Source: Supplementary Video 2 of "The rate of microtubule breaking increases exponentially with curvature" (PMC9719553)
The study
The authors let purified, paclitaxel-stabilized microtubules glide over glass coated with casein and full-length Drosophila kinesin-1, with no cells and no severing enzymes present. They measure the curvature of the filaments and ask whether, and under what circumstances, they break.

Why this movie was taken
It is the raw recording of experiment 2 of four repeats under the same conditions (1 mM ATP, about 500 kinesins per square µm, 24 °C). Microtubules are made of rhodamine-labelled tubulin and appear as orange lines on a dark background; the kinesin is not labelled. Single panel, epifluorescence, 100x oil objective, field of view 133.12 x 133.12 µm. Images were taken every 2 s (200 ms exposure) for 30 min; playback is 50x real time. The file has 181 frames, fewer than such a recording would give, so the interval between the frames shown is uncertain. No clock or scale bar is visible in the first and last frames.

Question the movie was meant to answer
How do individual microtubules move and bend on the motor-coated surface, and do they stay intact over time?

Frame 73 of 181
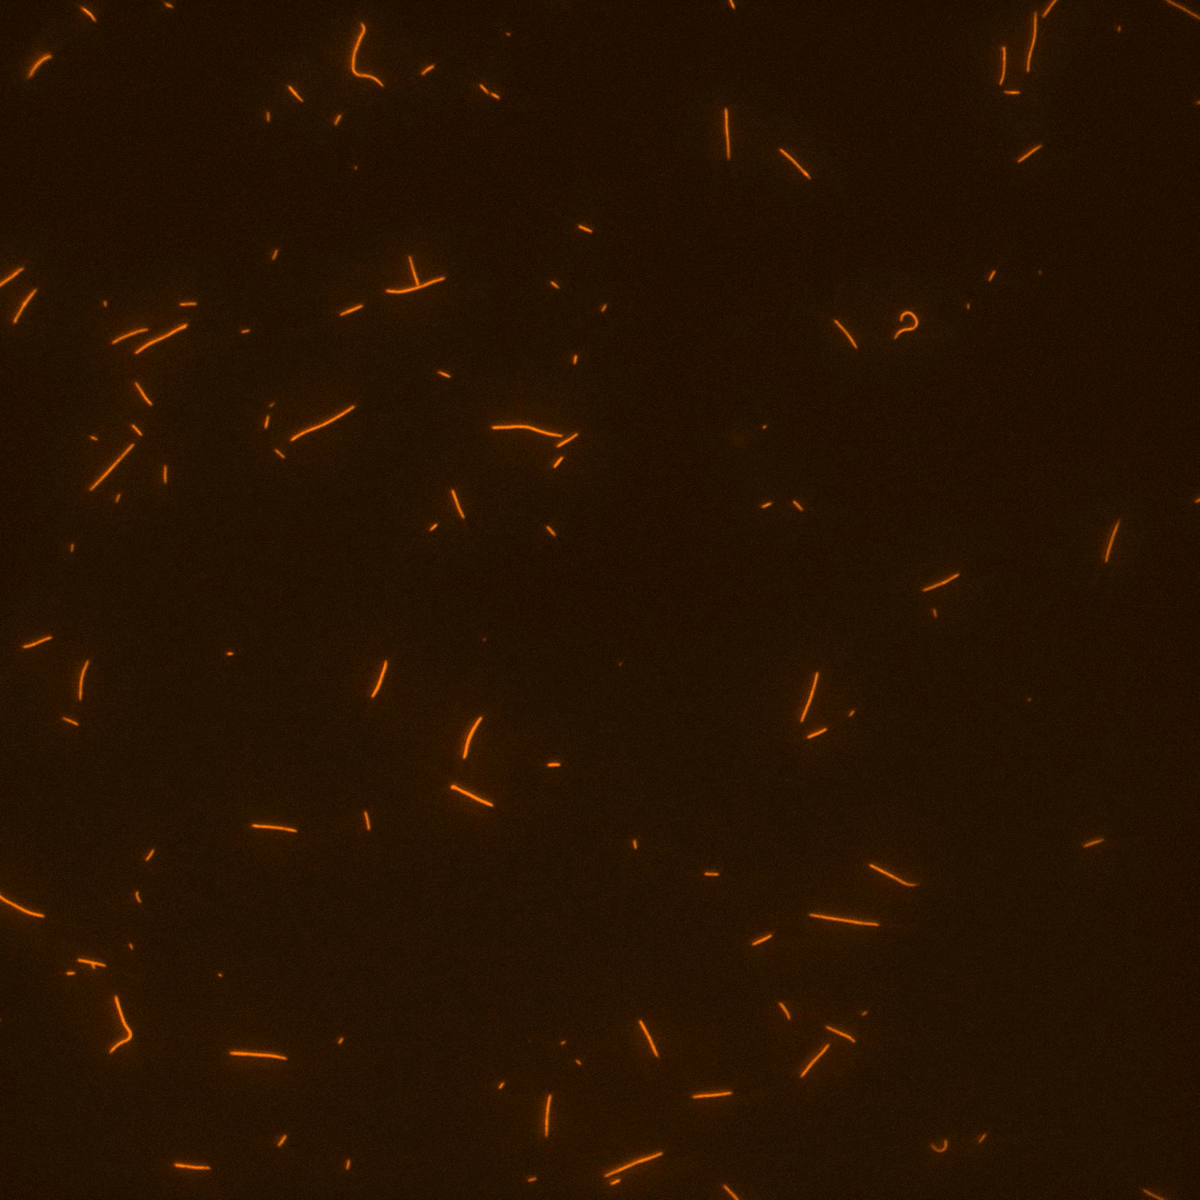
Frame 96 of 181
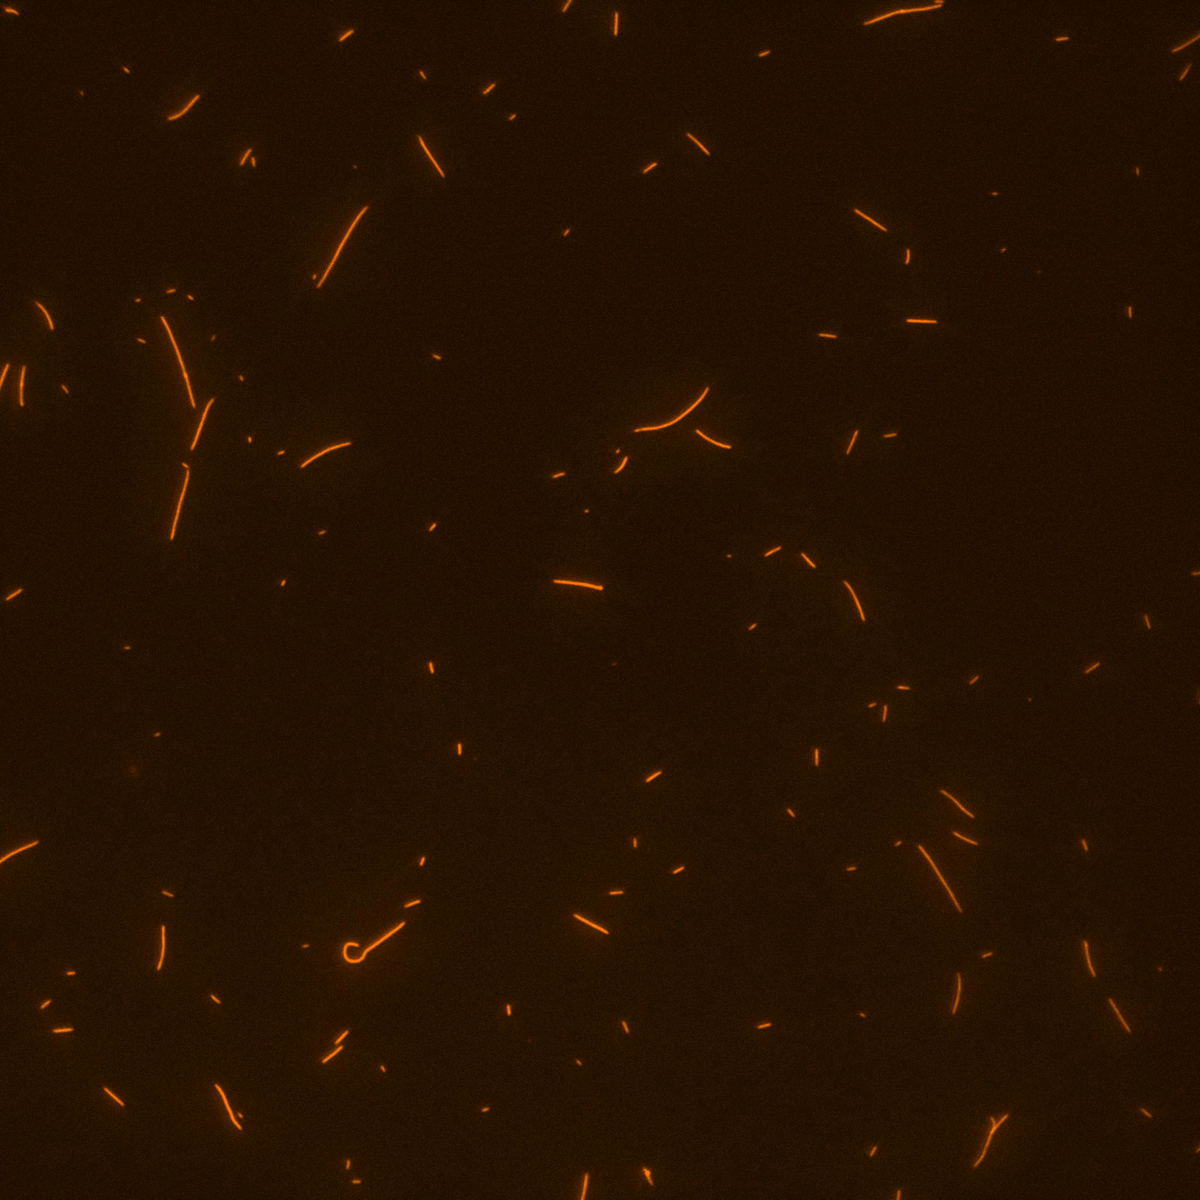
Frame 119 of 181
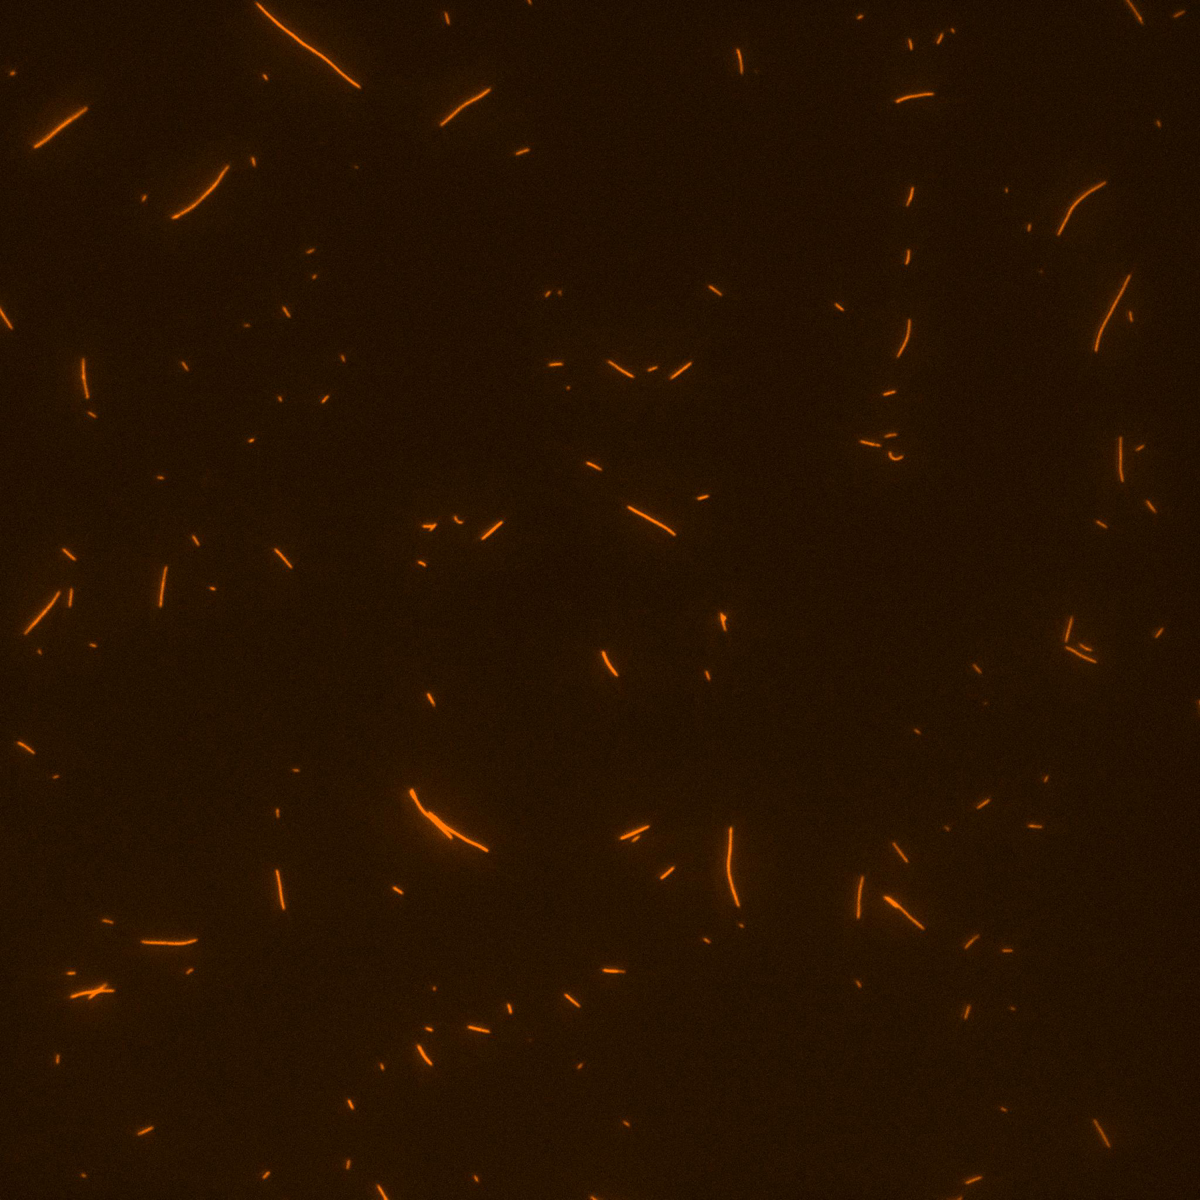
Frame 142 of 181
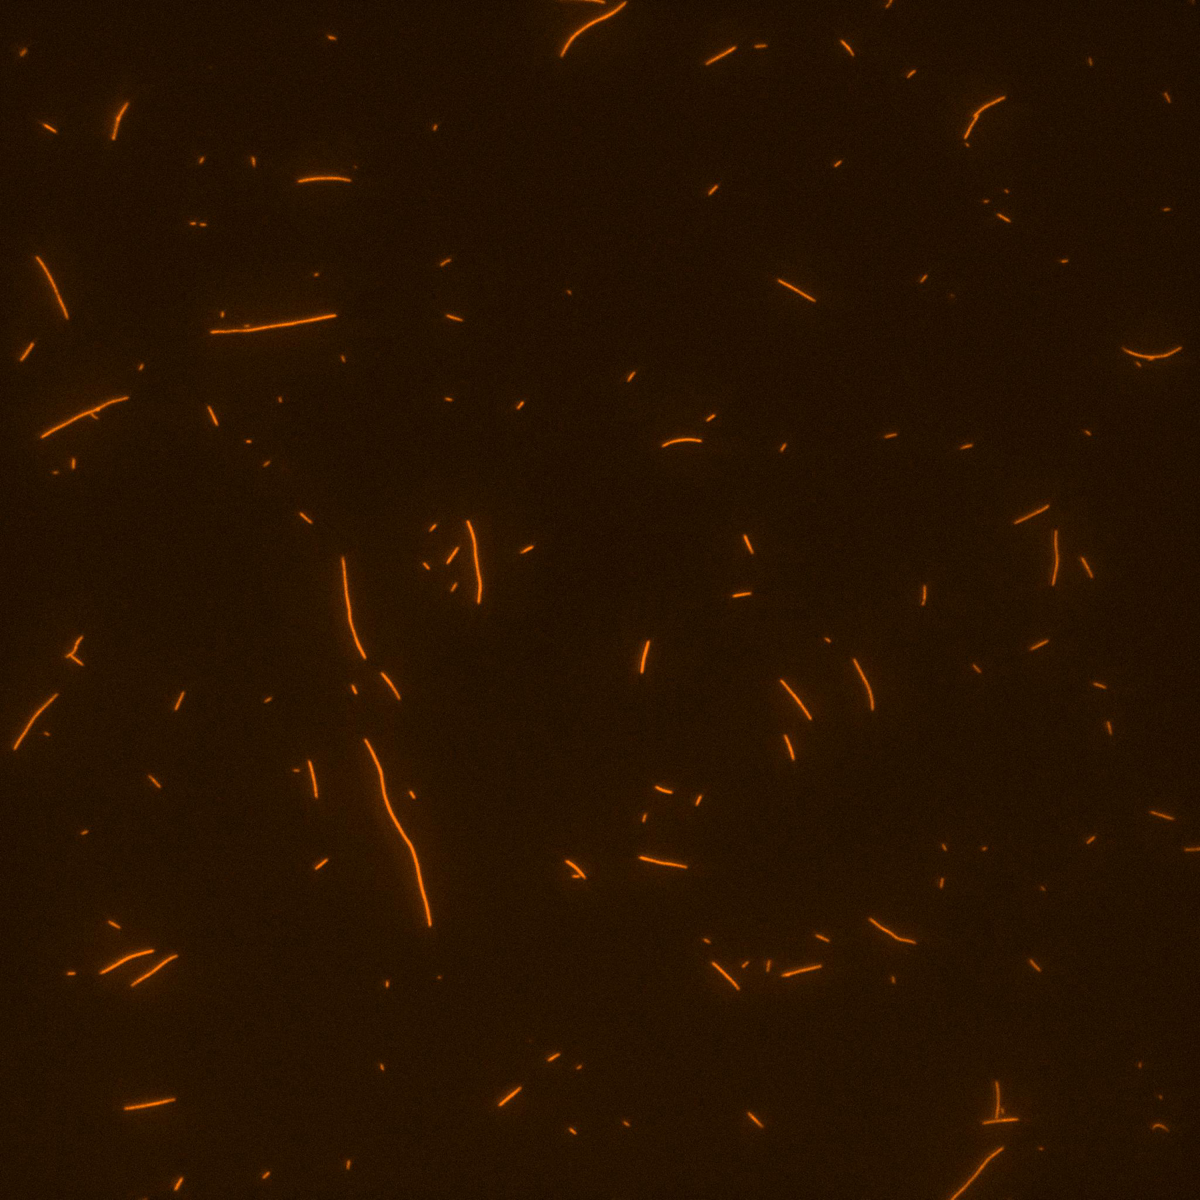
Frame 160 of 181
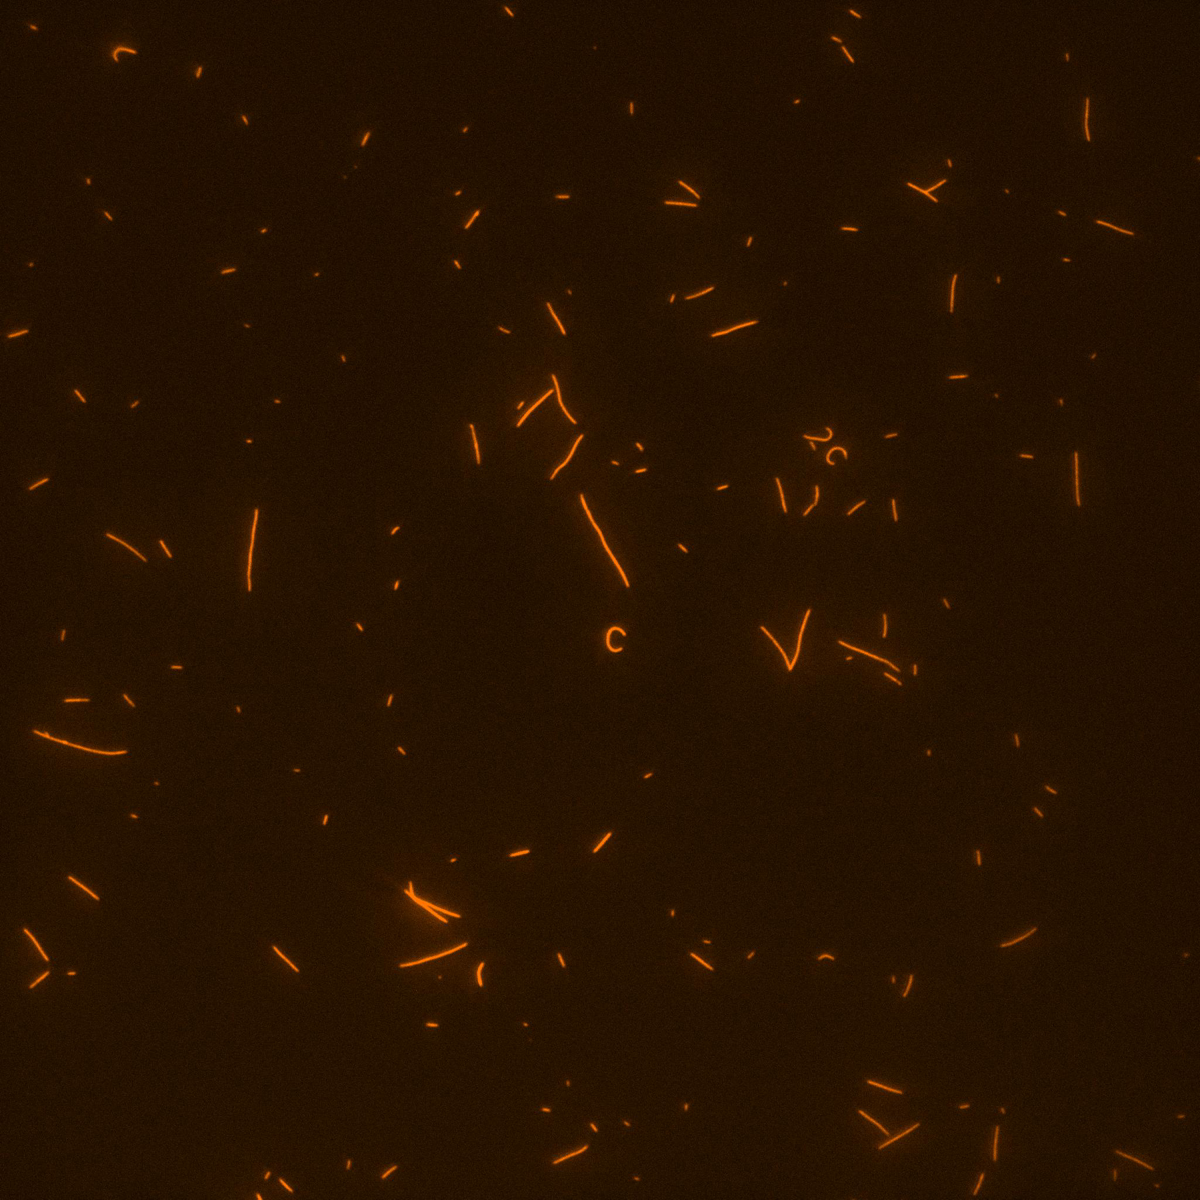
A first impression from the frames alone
A tightly coiled microtubule loses length that its pieces nearly account for. Seen: an 11 µm filament coils at about 1 µm radius in frame 96 and is still coiled, with an S-shaped outer part and short pieces beside it, in frame 98. My notes measured a drop of about a tenth in its fluorescence at frame 97, with a new piece of about 1.1 µm one frame's gliding away. The parent left straight at about 9.2 µm, and a submicrometre speck stayed where the coil's inner end had been. Parent, piece and speck sum to nearly 11 µm. Inference: motors pushing against a held end broke the lattice in or near its tightest bend, possibly twice. Landing of unrelated short filaments could mimic this.

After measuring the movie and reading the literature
A gliding microtubule apparently snapped at its rear
In one event, an 11 µm microtubule lost about 1.5 µm between two frames, most likely from its trailing end as that end was drawn round a tight loop, rather than from its front; the break itself was not seen.

The limits first: this is one event, the break itself was not imaged, and no repeat was found. Among 22 usable cases of a sharply bent tail in four movies, only this one broke, 0 of 20 in the other movies. Cause is untested.

Kinesin motors push microtubules head-first, so a filament normally follows the path of its front. That lets us read frames about 10 s apart.

The first reader's observation holds. A filament of 11.0 µm in frames 95-96 measures 9.5 µm in frame 97 and 9.3-9.4 µm in frames 101-103. An automatic tracer found the same 1.44 µm step unprompted, against noise of 0.12 µm, or 0.2-0.3 µm when bent; one coiled frame was misread by 0.6 µm. A 1.3 µm piece of full brightness appears in frame 97; the chance of such an orphan nearby is about 1.3%. Parent and piece make 10.8 of 11.0 µm. The fluorescence drop is 5-10% depending on the mask.

The proposed cause probably needs turning round. Overlaid contours show that the straight end in frame 96 is the front and the coiled end is the tail, following a loop its front made earlier. Curvature peaks at 1.3-1.5 per µm, 1.0-1.5 µm from the tail, matching the missing length. The piece lies 8.9 µm from that segment, one frame's glide, and 11.0 µm from the front segment, further than filaments travel. Distance alone would also allow an origin 7-8 µm along the filament. Front and tail advances do not settle it: a similar mismatch appears one frame earlier without any loss. I put rear breakage at about 75%.

A held front may explain the loops and a speck of about 0.3 µm left at the front tip's frame-98 position until about frame 108, but the matching shortening is within noise.

The source paper already establishes breakage under bending: 111 of 116 breaks with a pinned leading tip, 5 while gliding. Its listed break positions reach 7.0 µm from the leading tip for gliding filaments and under 4 µm for pinned ones. This one, at about 9.5 µm, fits neither and is not pictured. Without the spreadsheets I cannot say whether it was counted. What is left as new is the position of one break. The original 2 s recording should settle which end was lost and when.

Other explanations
1) Break at the FRONT, pinned or not (about 10%). For: tail advance 9.11 µm is near the movie median; 10 s hides intermediate shapes. Against: the piece would have had to move 11.0 µm. If instead the coiled end of 96 were the front, the filament would have swung sideways off its path.
2) Unrelated filament landed while the parent shortened otherwise (about 5%). For: orphans occur. Against: 0.013 chance, matching length and heading; the parent's step still needs a cause.
3) Tracing artefact (about 2%). For: errors up to 0.6 µm in a coil, and all four automatic losses inspected apart from this one were touching neighbours or unproven. Against: two tracers, and the shorter length persists when the filament is straight.
4) Protofilament splitting or wear (about 3%). Against: full brightness (clipping weakens this) and one step.
5) Tail snagged and torn off (about 5%). For: the piece sits still in 98-100. Against: it first moved about 9 µm.
6) Photodamage or a lattice defect as contributor: untested, cannot be excluded.

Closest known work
PMC9719553 (opened; nearest): same assay and same recording; breaks at bends, mostly near a pinned leading tip, plus 5 gliding breaks. Left as new: one break apparently about 9.5 µm behind a moving front, near the tail.
PMC13159159 (opened, passages): kinesin-buckled GDP microtubules break where curvature is high; differs in unstabilized, end-anchored filaments.
PMC5175155 (opened, passages): gliding taxol microtubules commonly break in two; half-bright bundles split from the leading end, sometimes the tail. Here the piece is full brightness.
PMC7611741 (opened, passages): kinesin gliding destroys capped GDP microtubules, some breaking when buckled; differs in lattice.
PMC12056559 (abstract only): simulated pinned filaments.

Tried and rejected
Coiled end of 96 as a pinned front: rejected by contour overlap. Head-tail advance gap as proof of rear loss: withdrawn, since unbroken 95-96 shows the same gap. Fluorescence drop: mask-dependent. Other automatic losses: main 92 (same filament, 12.87 to 11.09 µm), main 150, main 169 and other3 150 are touching neighbours; other3 138 (17.19 to 16.42 µm) unproven, the nearby piece probably pre-existed; main 152 seen in a check with a neighbouring short filament at hand, no break established; straight-filament losses in other3 and other4 not viewed. Frame 100's 10.11 µm trace: a short filament touches the end.

